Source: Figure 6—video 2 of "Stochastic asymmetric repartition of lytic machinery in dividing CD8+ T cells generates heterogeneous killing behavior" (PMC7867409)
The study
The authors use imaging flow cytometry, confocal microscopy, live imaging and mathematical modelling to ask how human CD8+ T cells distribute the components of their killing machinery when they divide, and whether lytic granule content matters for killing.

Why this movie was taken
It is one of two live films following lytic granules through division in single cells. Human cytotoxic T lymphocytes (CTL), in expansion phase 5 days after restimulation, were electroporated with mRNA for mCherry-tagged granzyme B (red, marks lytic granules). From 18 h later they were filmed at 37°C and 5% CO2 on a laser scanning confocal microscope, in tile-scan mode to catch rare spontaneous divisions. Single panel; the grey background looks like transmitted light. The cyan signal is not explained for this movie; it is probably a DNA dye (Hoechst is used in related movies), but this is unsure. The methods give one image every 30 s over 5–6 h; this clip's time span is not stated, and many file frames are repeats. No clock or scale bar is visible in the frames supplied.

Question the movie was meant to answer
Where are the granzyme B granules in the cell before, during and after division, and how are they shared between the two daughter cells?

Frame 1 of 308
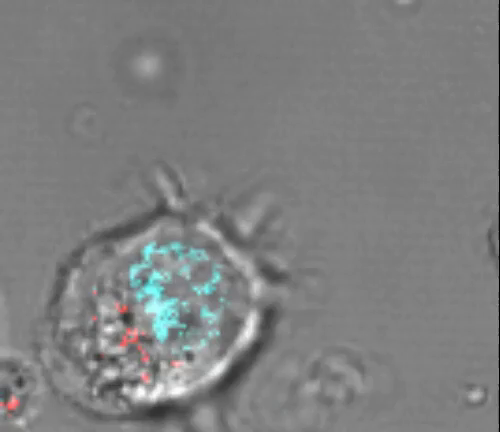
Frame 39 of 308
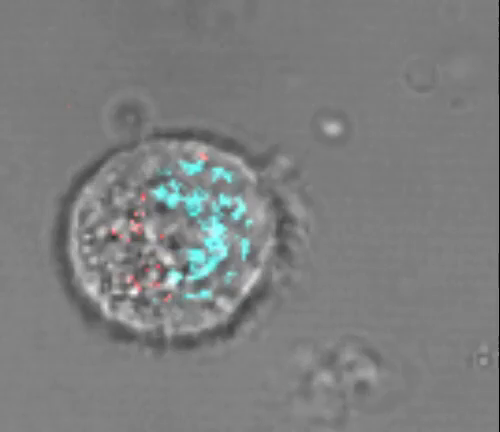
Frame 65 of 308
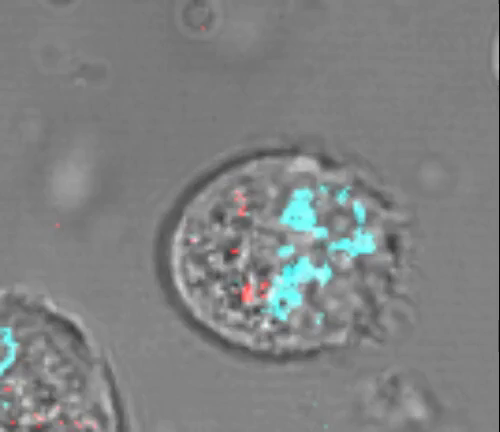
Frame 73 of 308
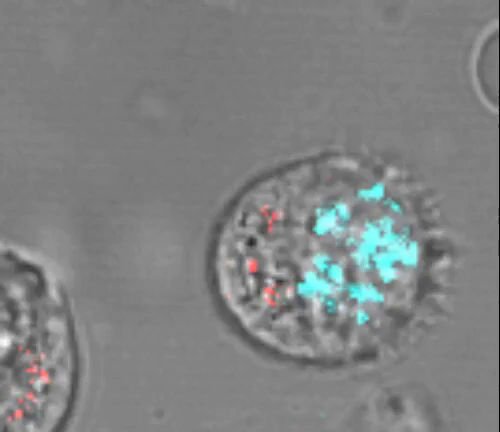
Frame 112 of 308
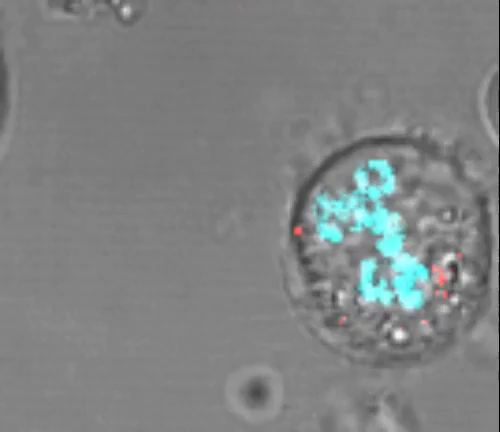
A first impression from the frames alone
Pre-mitotic front-rear polarity may be carried through mitosis and predict which daughter is granule-rich. At frames 1-18 the cell carries projections on the nuclear side and granules plus organelles on the other. Crawling neighbours have the same layout, nucleus first and granules behind (frames 148-157, 232-252). The ruffled fringe and the granules stay on broadly opposite sides through early mitosis (frames 39-79), and allowing for cell rotation the fringe still lies broadly away from the organelles at frames 112-139. The plate then forms roughly across this axis (frames 176-198), so one daughter receives the organelle-rich, former rear half. Inference: the unequal share may follow from a spindle lying along a remembered migration axis, and equal shares would result when the spindle lies across it. That gives a geometric rule and not just chance. With one cell it is only a hypothesis.

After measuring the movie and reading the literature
Granule polarity before division does not reliably persist
In the one killer T cell filmed here, granules start on the side away from the chromosomes and end almost all in one daughter, but in between they sit at the edge of the chromosome plate and in the cleavage furrow, so the movie does not show that the starting direction decides which daughter gets them.

The needed test comes first: relating the starting axis to the 3D granule share over many divisions could not be run. One cell, in one optical slice, was measurable.

A crawling killer T cell normally carries its nucleus forward and its granules behind. The first reader proposed that this layout survives mitosis and decides which daughter becomes granule-rich.

The early layout is real. From frames 35 to 86 (about 5 to 12.5 minutes, timing inferred from Figure 6B) granules and organelles point to 185-243° and chromosomes roughly to 0°. The hairy fringe points right in 5 of 6 re-measured images, and the cell drifts that way. This is expected: endo-lysosomes gather at the uropod of polarised T cells (abstract).

Persistence is not shown. Granule signal almost leaves the slice by frame 95, then reappears on the other side while the plate turns about 5°. The fringe loses direction by frames 129-142 and is partly outside the image. In 20 of 21 images from frames 108 to 193, the main granule direction lies within 20° of the plate's end, so on the division plane. The proposed rule would then predict equal shares. Instead, 48-65% of visible red is in the furrow zone in 7 of 7 images (frames 240-266), then enters the lower daughter, which holds 91-100% in 8 of 8 images from frame 275.

Several measurements go the other way. At frames 198-202 granules shift towards the lower pole. By anaphase the mid-plane split already favours the lower half (59-95%), and vesicle texture there is 1.35-2.4 times richer in 11 of 11 images. From frame 86 to metaphase, organelles and plate turn by broadly similar amounts. So rear cytoplasm may have been carried over, and the furrow did not create the whole bias. Tumbling out of the slice cannot be excluded.

No other movie settles it (0 of 4). Video 1 begins with a granule-bearing tail, then granules scatter and a cluster enters the mid-zone; the authors call it symmetric, but slice shares swing too much. The LysoTracker films give no usable axis.

The source reports the uneven share, notes clustering and models chance; its stimulation test concerns an external cue. Pre-mitotic polarity is already linked to division mode in blood stem cells, and interphase axes to spindles.

Verdict: early polarity seen in one cell and ordinary; granules rearranged by metaphase; cause of the unequal share untested; memory rule unsupported.

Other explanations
A) Remembered front-rear axis sets the granule-rich daughter (about 8%). For: early opposition; net organelle turn similar to plate turn; lower half vesicle-rich before furrowing. Against: granules change side relative to the plate at frames 90-103; equatorial in 20 of 21 metaphase images; fringe undirected by 129-142. By the proposed rule, granules across the spindle should be shared equally, yet the slice shows 91-100% in one daughter.
B) Bulk rear cytoplasm carried over passively by crowding, with no cortical memory (about 15%). For: same organelle evidence as A. Against: texture ratio near 1 later; membrane and focus confound it.
C) Out-of-plane tumbling hides a rigid polarity (about 10%). For: single slice; granules almost vanish at frames 90-95. Against: fringe becomes undirected. Not excludable without z-stacks.
D) Other or mixed (about 7%), including the fringe being new protrusion as the cell drifts: cell moves right while the fringe is right, then drifts left from about frame 103. Not tested further.
Contributor to any of these: slice effects on the final share. In video 1, which the authors call symmetric, the in-slice right share ranges 0.00-0.68 in late images. Against: main movie stays 91-100% lower in 8 of 8 images.

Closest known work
Nearest opened for the outcome: PMC7867409 (source; passages): same cell, same unequal share, attributed to chance; no axis measured.
Nearest opened for the idea: PMC6168157 (passages): in blood stem cells polarity before mitosis, governed by Cdc42, is strongly linked to division mode. Differs in cell, cargo and lack of a migration-axis angle.
PMC7521479 (passages): spindles align to the interphase long axis through cortical patterning without a fixed cue; no granules.
PMC8836802 (passages): lysosomes unequally inherited in human neural stem cells; no migratory axis.
Abstract only: PMC13503823 (endo-lysosomes at the uropod of polarised T cells, so the early layout is ordinary), PMC4910015 (adhesion geometry and retraction fibres to spindle axis), PMC5467175 (Sara endosomes dispatched unequally from the central spindle), PMC13753999 (asymmetric division in human T cells).
Left as new: only the untested angle-to-granule-share hypothesis in CTLs.

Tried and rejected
Automatic texture mask was too large and leaked into debris. Free and constrained circle fits mis-centred in several images and gave false fringe directions; fringe redone with hand-set centres and two ring widths. Organelle direction differs between two measures and is weak after about frame 150 in a check. DNA clustering failed at frames 219 and 223; discarded. Video 1 late shares are unstable and not used as a ratio. LysoTracker movies viewed, not measured.

